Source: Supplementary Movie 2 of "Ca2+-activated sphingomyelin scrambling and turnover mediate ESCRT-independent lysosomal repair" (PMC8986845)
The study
The authors injure lysosomes, pathogen-containing compartments or the plasma membrane of cultured cells with chemicals, bacteria or a laser, and test what the lipid sphingomyelin does there. Sphingomyelin normally lies mostly in the membrane leaflet facing away from the cytosol.

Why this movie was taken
It is the live bacterial infection experiment. RAW264.7 mouse macrophages express EqtSM-GFP (green), a sphingomyelin-binding reporter made in the cytosol, which is spread through cytosol and nucleus in undisturbed cells and can bind sphingomyelin only where it is accessible from the cytosol. They are infected with Mycobacterium marinum expressing mCherry (magenta). The strain is not named for this movie; it is presumably wild type. Single merged panel, spinning-disc confocal, 5 z-sections 1 µm apart, one image per minute; the printed clock runs from 0 to 48 min. How the clock's zero relates to the moment of infection is not stated. Scale bar 10 µm.

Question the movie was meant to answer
Does the distribution of the sphingomyelin reporter change in infected macrophages, and if so, when and where relative to the bacteria?

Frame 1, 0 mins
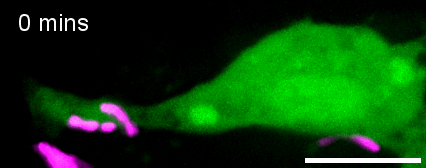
The macrophage is in its baseline state toward the bacteria: EqtSM fills cytosol and nucleus, and none of it outlines a bacterium. Sphingomyelin normally sits in the lumenal leaflet of phagosomes and lysosomes and the outer leaflet of the plasma membrane, out of reach of a cytosolic probe. Reporter therefore stays soluble, and recruitment would mean that sphingomyelin has become accessible, by lipid scrambling across the bilayer or by a hole that admits the probe. In other work, M. marinum uses its ESX-1 secretion system to damage the phagosome and reach the cytosol, so the bacterial compartment is where such exposure might be expected.

The cell extends a long, thin process, and several rods lie in or against it; another pair lies along the edge of the cell body and a larger clump lies beyond the process. This view cannot tell enclosed bacteria from attached ones. The oval nucleus is slightly brighter than the cytosol, as expected for a freely diffusing probe, and the dimmer process is probably just thinner. Two brighter reporter patches, one at the base of the process and one across the cell body, touch no visible bacteria. They may be compartments already exposing sphingomyelin, reporter aggregates or thicker cytoplasm; one frame cannot decide.

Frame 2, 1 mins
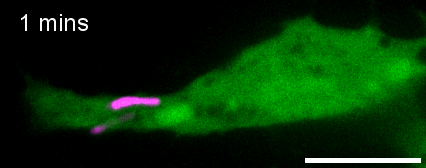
The macrophage still keeps its sphingomyelin out of reach around the bacteria: EqtSM remains diffuse, and neither the long rod along the edge of the process nor the fainter rod below it has a reporter rim or cap. What has changed is cell shape and bacterial position. The process is thicker, the rods in it lie differently, and the pair beside the cell body and the outlying clump are gone from view. *M. marinum* does not swim, so moving cytoplasm probably carried the rods. However, the nucleus has also lost its contrast, so a focus shift, or a longer gap than the clock implies, may account for much of this, and rods cannot be matched one to one.

The reporter patch at the base of the process now lies 2–3 µm nearer the rods, broader but still separate from them. Its persistence favours a discrete body or local thickening over a momentary fluctuation, but its soft, filled shape is not the ring expected of a coated vacuole. Small dark areas in the cytosol are probably organelles that exclude the probe.

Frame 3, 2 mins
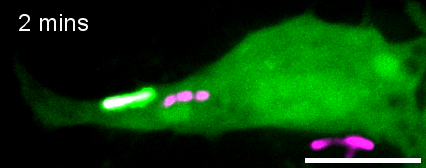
The macrophage has now exposed sphingomyelin to its cytosol around one bacterium: EqtSM coats the roughly 4 µm rod along the edge of the process from end to end, with a thicker cap at the end nearer the cell body. The rod matches last minute's bare one in length and position, so it is probably the same bacterium. If so, the coat formed within about one frame, fast enough for a ready-made cytosolic probe to be captured by newly accessible lipid.

Damage to a tight-fitting vacuole, probably by ESX-1, would explain this. The coat cannot distinguish scrambled lipid from probe entering through a hole, and because the rod lies at the cell margin, injured plasma membrane remains possible.

The beaded chain a micron or so away stays uncoated, as do the rods outside the cell body, so exposure is local to one compartment. The cell body keeps abundant soluble reporter. The patch near the chain has dimmed without forming a ring, making it an unlikely precursor of this coat.

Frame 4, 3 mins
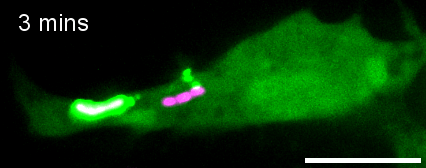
The macrophage is exposing more sphingomyelin around the first bacterium and has begun to do so at a second site. EqtSM now forms a thick sleeve around the whole rod, including its cytosolic side and the tip-facing end that was thinly coated, which favours the vacuole membrane over injured plasma membrane. Saturated signal exaggerates the sleeve's width. At the end nearer the cell body the sleeve bulges, with a small punctum just beyond, perhaps damaged membrane budding or vesicles nearby.

The beaded chain, bare a minute ago, now carries a reporter spot on its end bead only, and a bright cluster sits nearby at the cell margin. Exposure there seems to start focally, unlike the first rod, whose onset may have fallen between frames. The cluster could be vacuole fragments or damaged plasma membrane.

The coated rod has moved about 2.5 µm toward the process tip, as has the soft reporter patch, so cytoplasm probably carried both. The cytosol is dimmer than a minute ago but no dimmer than at 1 min, before any coat existed, so a focus change explains this more readily than probe capture.

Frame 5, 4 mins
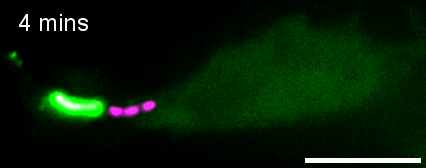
The macrophage keeps sphingomyelin exposed around the first rod, while the apparent second site has not held. EqtSM still sleeves that rod along its whole length, but the bulge and punctum at its end are gone, so that material has probably moved off, merged or left focus. The beaded chain is bare again and its neighbouring cluster has gone, so last minute's spot may have been a passing damaged vesicle rather than the start of a coat, although brief exposure followed by membrane removal is possible. Small reporter puncta now lie toward the process tip, too far away to match with confidence.

Both bacteria have shifted tipward, the chain by about 4.5 µm and the coated rod by about 2 µm, leaving them almost end to end. One stays coated and the other bare, so exposure remains specific to one compartment.

The coated rod has lost about two fifths of its mCherry signal within this minute, against about a tenth for the bare chain. The rod tilting out of focus could do this; damage to the bacterium itself is a guess. Soluble reporter has also fallen by more than half throughout the cell, where capture on membrane may contribute but bleaching, focus or leakage cannot be excluded.

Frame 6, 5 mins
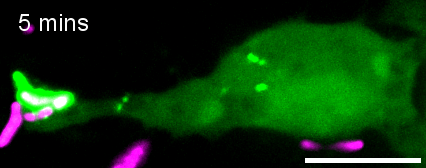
The macrophage keeps sphingomyelin exposed around the first rod, and the exposed membrane now reaches beyond it: EqtSM still sleeves the rod and also fills a blunt extension, nearly 2 µm long, at its tip-facing end, with no bacterium visible inside. This is probably vacuole membrane pulled out or peeled off the bacterium, or a damaged neighbouring compartment fused or pressed against it.

The beaded chain has been carried about 7.5 µm tipward in this minute while the coated rod beside it moved less than 3 µm. Shared cytoplasmic drift cannot explain such a difference, so motors probably pulled the chain's compartment along the process. Two beads now lie alongside the rod, mostly bare with a small reporter spot on one, while the third lies over the sleeve's cell-body end, where overlap hides whether it has any coat of its own. The larger rod touching the sleeve stays uncoated.

Separate puncta, none touching a visible bacterium, appear in the cell body and process, perhaps small damaged vesicles or shed membrane. Soluble reporter has recovered and bacteria outside the cell body are visible again, so last minute's cytosolic dimming was mainly a focus change, not probe capture, bleaching or leakage.

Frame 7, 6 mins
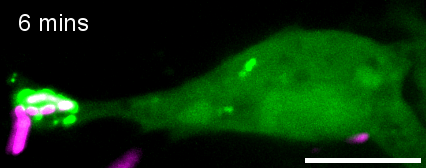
The macrophage's damaged bacterial compartment is being remodelled while its sphingomyelin stays exposed. EqtSM still sleeves the first rod, but the blunt extension has gone, leaving rounded bulges on the sleeve and two tiny puncta where its tip had been. That fits pliable membrane that drew back or broke up better than a stable neighbouring compartment, though movement out of focus is possible.

New reporter bodies up to about 1 µm long lie on the far side of the beaded chain, one touching it. They may be membrane shed from the damaged vacuole, or vesicles carried in, since the puncta farther along the process have gone.

The two clear beads now carry reporter along their sleeve-facing edges only. This could be the start of their own exposure, or glare from the saturated sleeve. The third bead still lies over the sleeve's cell-body end, so its apparent coat may be no more than overlap with the rod's. The larger rod remains essentially bare despite contact, so exposure does not simply spread by touch.

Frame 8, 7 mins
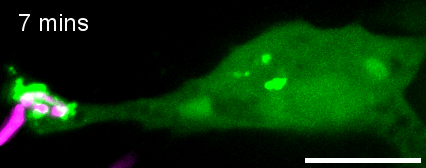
The macrophage's damaged vacuole membrane seems to be coming away from the bacterium while its sphingomyelin stays exposed. The EqtSM sleeve has become lopsided: reporter is heaped into an irregular mass beside the tip-facing half, with a projection toward the process tip, while the coat along the rest of the rod has thinned enough for mCherry to show through. Rupture followed by peeling or crumpling would do this, though membrane retrieval, or rotation of the rod, is also possible.

The third bead, still against the rod's cell-body end, is now partly bare, with ragged reporter fragments on its cell-body side. The middle bead carries reporter on its face away from the sleeve, so glare alone cannot explain its label; it may be capped by the body that touched the chain last minute. The tip-most bead lies against the reporter mass. The larger bare rod has tilted outward and remains uncoated.

Deep in the cell body, a reporter body nearly 2 µm long and several smaller ones touch no visible bacteria. They may be damaged endolysosomes or transported shed membrane, but cannot be matched to earlier puncta.

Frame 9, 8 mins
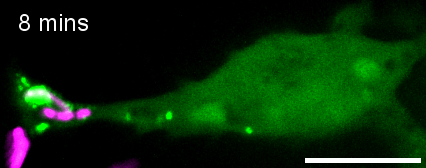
The macrophage's damaged vacuole membrane has gathered at one end of the first bacterium, leaving much of the rod without a coat. EqtSM now forms a compact, rounded mass about 2 µm long around the tip-facing end, while the other half carries only traces along its outer edge. This strengthens the idea of ruptured membrane retracting or peeling, and may leave that half exposed to cytosol. However, bareness alone cannot distinguish a naked bacterium from one inside resealed membrane.

The chain has slid clear of the sleeve and shows three beads, all essentially bare. The label on the third bead while it overlapped the sleeve was therefore probably the rod's coat or fragments pressed against it, although rapid coat loss is possible. Reporter once touching one bead probably corresponds to the separate body, about 1 µm long, nearby. The larger rod has moved about 2 µm from the mass, still unlabelled.

The large reporter body in the cell body has gone, and small puncta lie nearer the process; transport or focus could explain this.

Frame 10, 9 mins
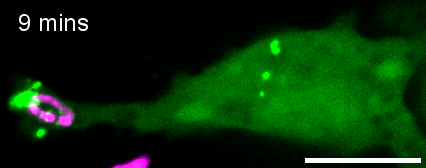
The macrophage's damaged membrane has now come almost completely off the first bacterium. EqtSM is concentrated in a dense mass about 2 µm long at the rod's tip-facing end, and most of the mass no longer overlaps mCherry, whereas a minute ago it enclosed that half of the rod. Nearly the whole curved rod, close to 4 µm, is bare. The strongly labelled area there has fallen from about 9.5 µm² at 5 min to about 3 µm², through compaction, loss of label or both. This supports the rupture-and-retraction reading, though the rod may equally have slid out of the collapsed membrane as the cytoplasm moved. Soluble reporter remains in the process, so probe shortage is an unlikely cause of the bareness; resealed membrane, or enzymatic removal of exposed sphingomyelin, is still possible.

The three-bead chain has swung alongside the rod, meeting it at the cell-body end and the mass at the other. The nearest bead's label therefore probably reflects contact, and only faint specks mark the others.

The separate body near the chain persists, slightly smaller, so the shed membrane, if that is what it is, still exposes sphingomyelin. Three bodies now lie deep in the cell body without visible bacteria; their origin remains unresolved.

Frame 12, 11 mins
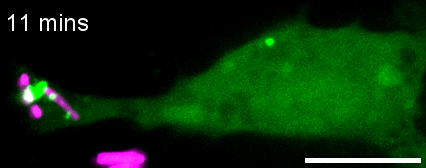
The macrophage holds its exposed sphingomyelin in a compact remnant attached to one end of the first bacterium, and a second bacterial body is now heavily labelled. The EqtSM mass, about 2.5 µm² in area, has become two-lobed, yet it stays on the same end of the rod although the bacteria have rearranged. That argues for membrane still tethered there, and against the rod simply having slid free.

The three beads have swung round to the tip side of the mass. The central one, partly overlapped by reporter at first, is now almost wholly covered, while the outer two are bare. This may be focal exposure on its own vacuole, or the remnant pressed over it in projection.

Most of the rod is uncoated, but a small reporter patch has appeared on it and another beside its far end, either drifting fragments or minor renewed exposure. The rod's mCherry is still about two fifths below its level before the drop at 4 min, although focus has recovered and the chain has stayed bright. A lasting change in that bacterium is therefore possible, though a shift in its depth could still contribute. The separate body near the chain has gone, and the bodies in the cell body fell from three to one bright one, consistent with clearance, fusion or loss of focus.

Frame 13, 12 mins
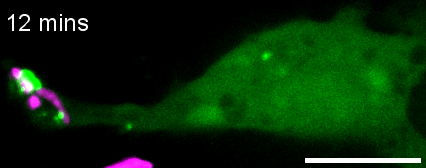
The macrophage still holds its exposed sphingomyelin in one dense membrane mass, but the mass now lies along the bead chain more than on the first rod. The EqtSM body, still a little over 2 µm long and no smaller in area, flanks the central bead, overlaps the edge of the tip-most one and touches the rod only at its end.

The central bead is labelled mainly on its mass-facing side, with a partly bare opposite edge. That favours remnant membrane pressed against it, although a separate punctum on the bare side leaves room for exposure on its own vacuole. The third bead stays bare.

The rod's mid-length patch has gone, so it was probably a passing fragment. Reporter near its far end has persisted and brightened into a round body about 0.5 µm across, with a fainter neighbour. This could be a small damaged vesicle docked there or focal renewed exposure, but no sleeve is re-forming. A small punctum has also appeared in the process about 5 µm from the rod toward the cell body, perhaps a fragment already on its way out.

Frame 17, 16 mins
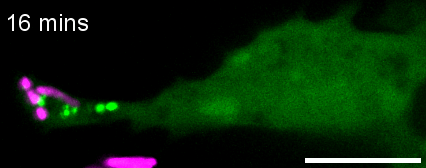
The macrophage's damaged membrane mass has broken into separate vesicle-like bodies that are leaving the bacteria. The EqtSM mass first split around the central and third beads. Within about two minutes it had become several rounded bodies, the largest about 1.5 µm across beside the third bead and smaller ones along the rod. These then came off, and all three beads and the rod are now essentially bare, apart from one small body touching the central bead and a loose cluster near the rod's far end. The third bead was heavily overlapped and then bare again, so bead label reflected remnant contact rather than exposure on their own vacuoles.

Two bodies, each about 0.8 µm, now lie 2–3 µm from the rod toward the cell body. They may be the pair last seen beside the rod, about 5 µm away, or the largest body, last seen about 7 µm away beside the third bead and now gone. Either way they were probably carried by motors along microtubules; in Shigella infection, dynein pulls vacuole remnants off the bacteria in this way (PMC10844605). Their brightness shows that sphingomyelin stays accessible after detachment. The small punctum farther along the process crept toward the cell body and faded. In other infections, vacuole remnants are cleared by autophagy; nothing here tests that.

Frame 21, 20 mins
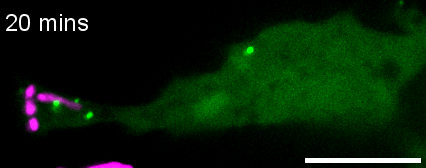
The macrophage has finished stripping the labelled membrane from the bacteria and is dispersing the pieces. The rod and all three beads stay bare of any EqtSM sleeve, although soluble reporter remains around them. Either no membrane encloses them now, or it keeps its sphingomyelin out of the probe's reach.

The pair of bodies heading toward the cell body left the process within a minute. A smaller pair then appeared at the base of the process, over 6 µm along if it is the same one, which suits motor-driven transport. Later puncta in the cell body, ending as one near its margin, could be its descendants, but minute-spaced frames cannot link them.

About three bodies, mostly 0.5 µm or less, linger near the rod. They touch the rod or central bead and move off again without spreading, so this is probably passing contact rather than renewed damage. Less reporter is now held on membrane overall, consistent with clearance, resealing or movement out of focus.

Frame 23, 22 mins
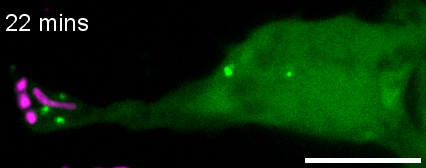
The macrophage leaves the bacteria without labelled membrane, and the remaining fragments persist rather than being rapidly destroyed. The rod and all three beads stay free of any EqtSM coat. Three small bodies still lie around the rod; they dim at 21 min and two are bright again at 22 min, so their fading was probably a focus change. Soluble reporter across the cell body also brightens by nearly half at 22 min and the neighbouring cell comes into view, which confirms that the plane of focus moved. This cautions against reading brief losses as clearance, and suggests that some sphingomyelin stays accessible on detached membrane.

The body near the cell-body margin has moved about 2.5 µm toward the process base as that margin changed shape, so drifting cytoplasm could explain its motion as well as motors. It now has a faint companion, and a smaller punctum has appeared about 5 µm deeper, probably a vesicle entering focus rather than a newly damaged one.

The rod bends near its middle at 22 min, perhaps flexing at a junction between sibling cells, or simply turning its existing curve into view.

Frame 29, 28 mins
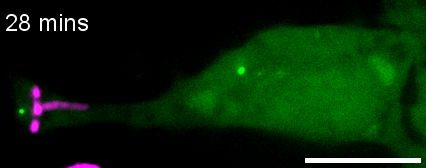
The macrophage makes no new sphingomyelin-exposing compartment around these bacteria, and the leftover fragments dwindle. The rod and all three beads stay free of an EqtSM coat throughout. Of the three small bodies near the rod, only two are evident at 25 min and one from 26 min. They may have been cleared, fused, resealed or moved out of focus. Loss lasting several frames makes clearance more credible than at 22 min, but does not prove it. Bodies overlap the third bead, the rod's end and then the central bead without spreading, and one now lies free about 1.5 µm beyond the chain, supporting passing contact over renewed damage.

The rod drifted about 2 µm from the chain, then came back end-on against its central bead, so the two are not tightly bound together. Its bend smoothed out and its curve reversed, favouring rolling over a fixed kink.

In the cell body, the main fragment stays bright while moving back and forth by up to 4 µm a minute, with little net travel, as bidirectional motors or shifting cytoplasm would produce. The deeper punctum has faded. In the neighbouring cell, a bright reporter body reaches the field's edge at 25–26 min with no bacterium in view, then is gone, so such bodies are not confined to the first macrophage.

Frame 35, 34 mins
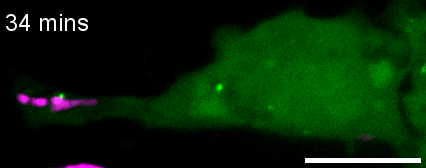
The macrophage keeps the bacteria free of sphingomyelin-exposing membrane while a few detached fragments persist. The rod and all three beads stay bare of EqtSM, although one small body brushes the chain from 29 to 31 min, crosses to its other side, and by 34 min touches the overlapping ends of the rod and third bead. It never spreads, so these are again probably chance contacts.

The rod pulls away from the central bead, settles against the third, arches, then straightens as chain and rod align. This suits moving cytoplasm bending a flexible bacterium.

In the cell body, the main fragment shifts about 3 µm toward the process, fades out by 33 min, then reappears within 1 µm of where it was last seen. Focus explains this better than clearance, further weakening brief losses as evidence of destruction.

Another bacterium, uncoated, comes and goes at the rear cell margin; it may be outside the cell or in an intact vacuole. The ruffling cell edge and retained soluble reporter suggest a live, unruptured macrophage.

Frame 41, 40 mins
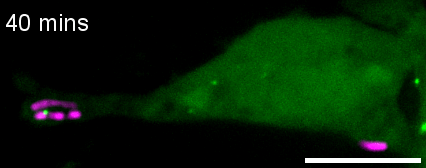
The macrophage still exposes no new sphingomyelin around the bacteria in its process. The rod and three beads separate, run side by side and draw close again, all without an EqtSM coat. The small leftover body overlies the rod, then meets the cell-body-side bead at 38 min and the tip-most bead by 39 min without spreading, so it behaves as a mobile fragment, not a growing injury.

The bacterium at the rear comes fully into view and shifts about 3 µm from the gap between cells to the lower margin, uncoated throughout. That fits an attached bacterium or one in an intact vacuole.

The neighbouring cell shows the strongest reporter bodies of this interval at 37 min, one apparently overlapping mCherry. It may be exposing sphingomyelin on its own bacterial compartment, but that body lies at the field's edge and is gone a minute later.

In the cell body, the main fragment keeps shuttling, up to 3 µm a minute, and dims from 38 min, through focus, loss of accessible lipid or clearance.

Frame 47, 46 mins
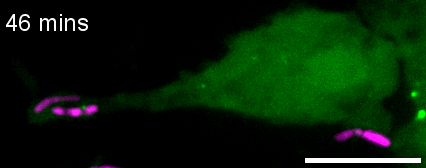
The macrophage still exposes no new sphingomyelin around its own bacteria, while the neighbouring cell gives the clearest sign so far of a second labelled infection site. At 45 min the neighbour's bright EqtSM bodies overlap mCherry at the field's edge, with reporter about three times its soluble level over the bacterium. The uncoated rear bacterium, just as bright in mCherry, carries no such signal, so this is not spill-over between markers. The bodies disappear a minute later as the neighbour's other puncta shift outward by about 0.7 µm, so leaving view, helped by a change of focus, explains this better than loss of label. The 37 min hint is strengthened, though onset and shape remain unseen.

The rod and beads in the process stay bare. The leftover body tracks along the chain from the tip-most to the cell-body-side bead by 44 min, then dims between beads without spreading, as a mobile fragment would.

The rear bacterium is longer than it seemed, about 5 µm with a bend between two segments, perhaps unseparated siblings; it too stays uncoated.

In the cell body, the main fragment jumps about 3 µm deeper, then stays put and fades, while a second faint punctum persists nearer the process. Ruffling continues along the cell margin.

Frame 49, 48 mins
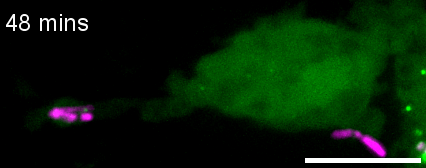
The neighbouring cell again shows a second sphingomyelin-exposing infection site. At 47 min EqtSM overlaps mCherry at the field's edge, and by 48 min a bacterial body about 1 µm across comes further into view. Reporter lies over it at about twice the soluble level, weaker than the overlap at 45 min and with no clear rim, while a much brighter reporter body sits beside it. This is probably a bacterium, or one end of it, in or against a damaged vacuole, but its onset was not seen. A large reporter body nearby dims within a minute, through focus or loss of label.

The main macrophage forms no new coat. The rod and beads are drawn together, with a diffuse reporter haze that suggests thicker cytoplasm rather than bound membrane. The leftover body meets the rod's end without spreading. The process thins behind them while rounded lobes form at its base, probably as the cell retracts or ruffles. The rear bacterium stays uncoated.

Sphingomyelin exposure on the first rod was thus rapid, local and transient: labelled membrane detached and dispersed, leaving bacteria bare. What became of that membrane remains unresolved.

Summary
A macrophage normally keeps sphingomyelin facing the vacuole lumen or cell exterior, so cytosolic EqtSM stays diffuse, as at 0–1 min. At 2 min, EqtSM coated one *M. marinum* rod along its length, and by 3 min it formed a thick sleeve, probably because the vacuole was damaged and exposed its lumenal sphingomyelin. At 4 min this rod lost about two fifths of its mCherry, and did not regain it, while the bare chain beside it stayed bright. The labelled membrane extended beyond the rod at 5 min, became lopsided at 7 min, and gathered at one end by 8–9 min, when the strongly labelled area had fallen to about a third of its peak and most of the rod was bare. The remnant was pressed against a neighbouring bead chain at 11–12 min, then broke into vesicle-like bodies that had largely left the bacteria by 16 min. From 20 to 48 min these bacteria gained no new coat, while dwindling fragments touched them or shuttled in the cell body. The macrophage kept soluble reporter and a ruffling margin, suggesting that it survived. A neighbouring cell showed reporter overlapping mCherry at the field's edge at 37, 45 and 47–48 min, most strongly at 45 min.

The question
Yes, the distribution changes; the movie answers when and where clearly for one bacterium, but only partly in general. EqtSM is diffuse at 0–1 min, sleeves one rod at 2–6 min, retracts to its end at 7–9 min, and detaches by about 16 min. Nearby beads never gain a stable coat of their own, so recruitment is local and transient. In the study's *Salmonella* movie some bacteria stay labelled for tens of minutes, so fast loss is not a property of the probe. Timing after infection is unknown because the clock's zero is undefined. One well-followed event cannot give a frequency, and the neighbour's site lacks a visible onset. The movie cannot separate lipid scrambling from probe entry through a hole, show that ESX-1 caused the damage, or tell a naked bacterium from one in membrane that has resealed or lost its exposed sphingomyelin to enzymes. The last is plausible because, in the study's companion movies, a sphingomyelinase placed on lysosomes almost abolishes EqtSM recruitment. In *Salmonella* vacuoles, sphingomyelin exposure precedes rupture (PMC7416114), so the sleeve need not mean an open vacuole.

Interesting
First, the labelled membrane collapsed toward one rod end and stayed attached before fragmenting (7–16 min). A tether or polar bacterial activity could hold it there. In *Shigella* infection dynein pulls vacuole remnants off (PMC10844605), but here the remnant first gathered at the end away from the cell body. The retraction is fairly certain, the tether a guess. Faster volumetric imaging with an independent vacuole-membrane marker and a bacterial pole marker would test this.

Second, the beads stayed essentially bare within a micron of the coated rod, kept most of their mCherry, and were carried about 7.5 µm in one minute (4–5 min), faster than the rod. They may have been in intact, motor-driven vacuoles, already cytosolic or less active in secretion. The selectivity is clear, its cause unknown, and whether the rod's dimming means bacterial injury is a guess. Galectin and vacuole markers and a bacterial viability reporter, with ESX-1-deficient bacteria as a control, could distinguish these.

Third, reporter bodies without visible bacteria appeared in the cell body by 5 min, and some fragments stayed labelled for many minutes. They may be shed membrane or separately damaged lysosomes. Persistence is moderately certain, origin uncertain. Photoactivating a tagged vacuole-membrane protein would trace origin; lysosome and autophagy markers, with microtubule disruption, would test identity, fate and transport.

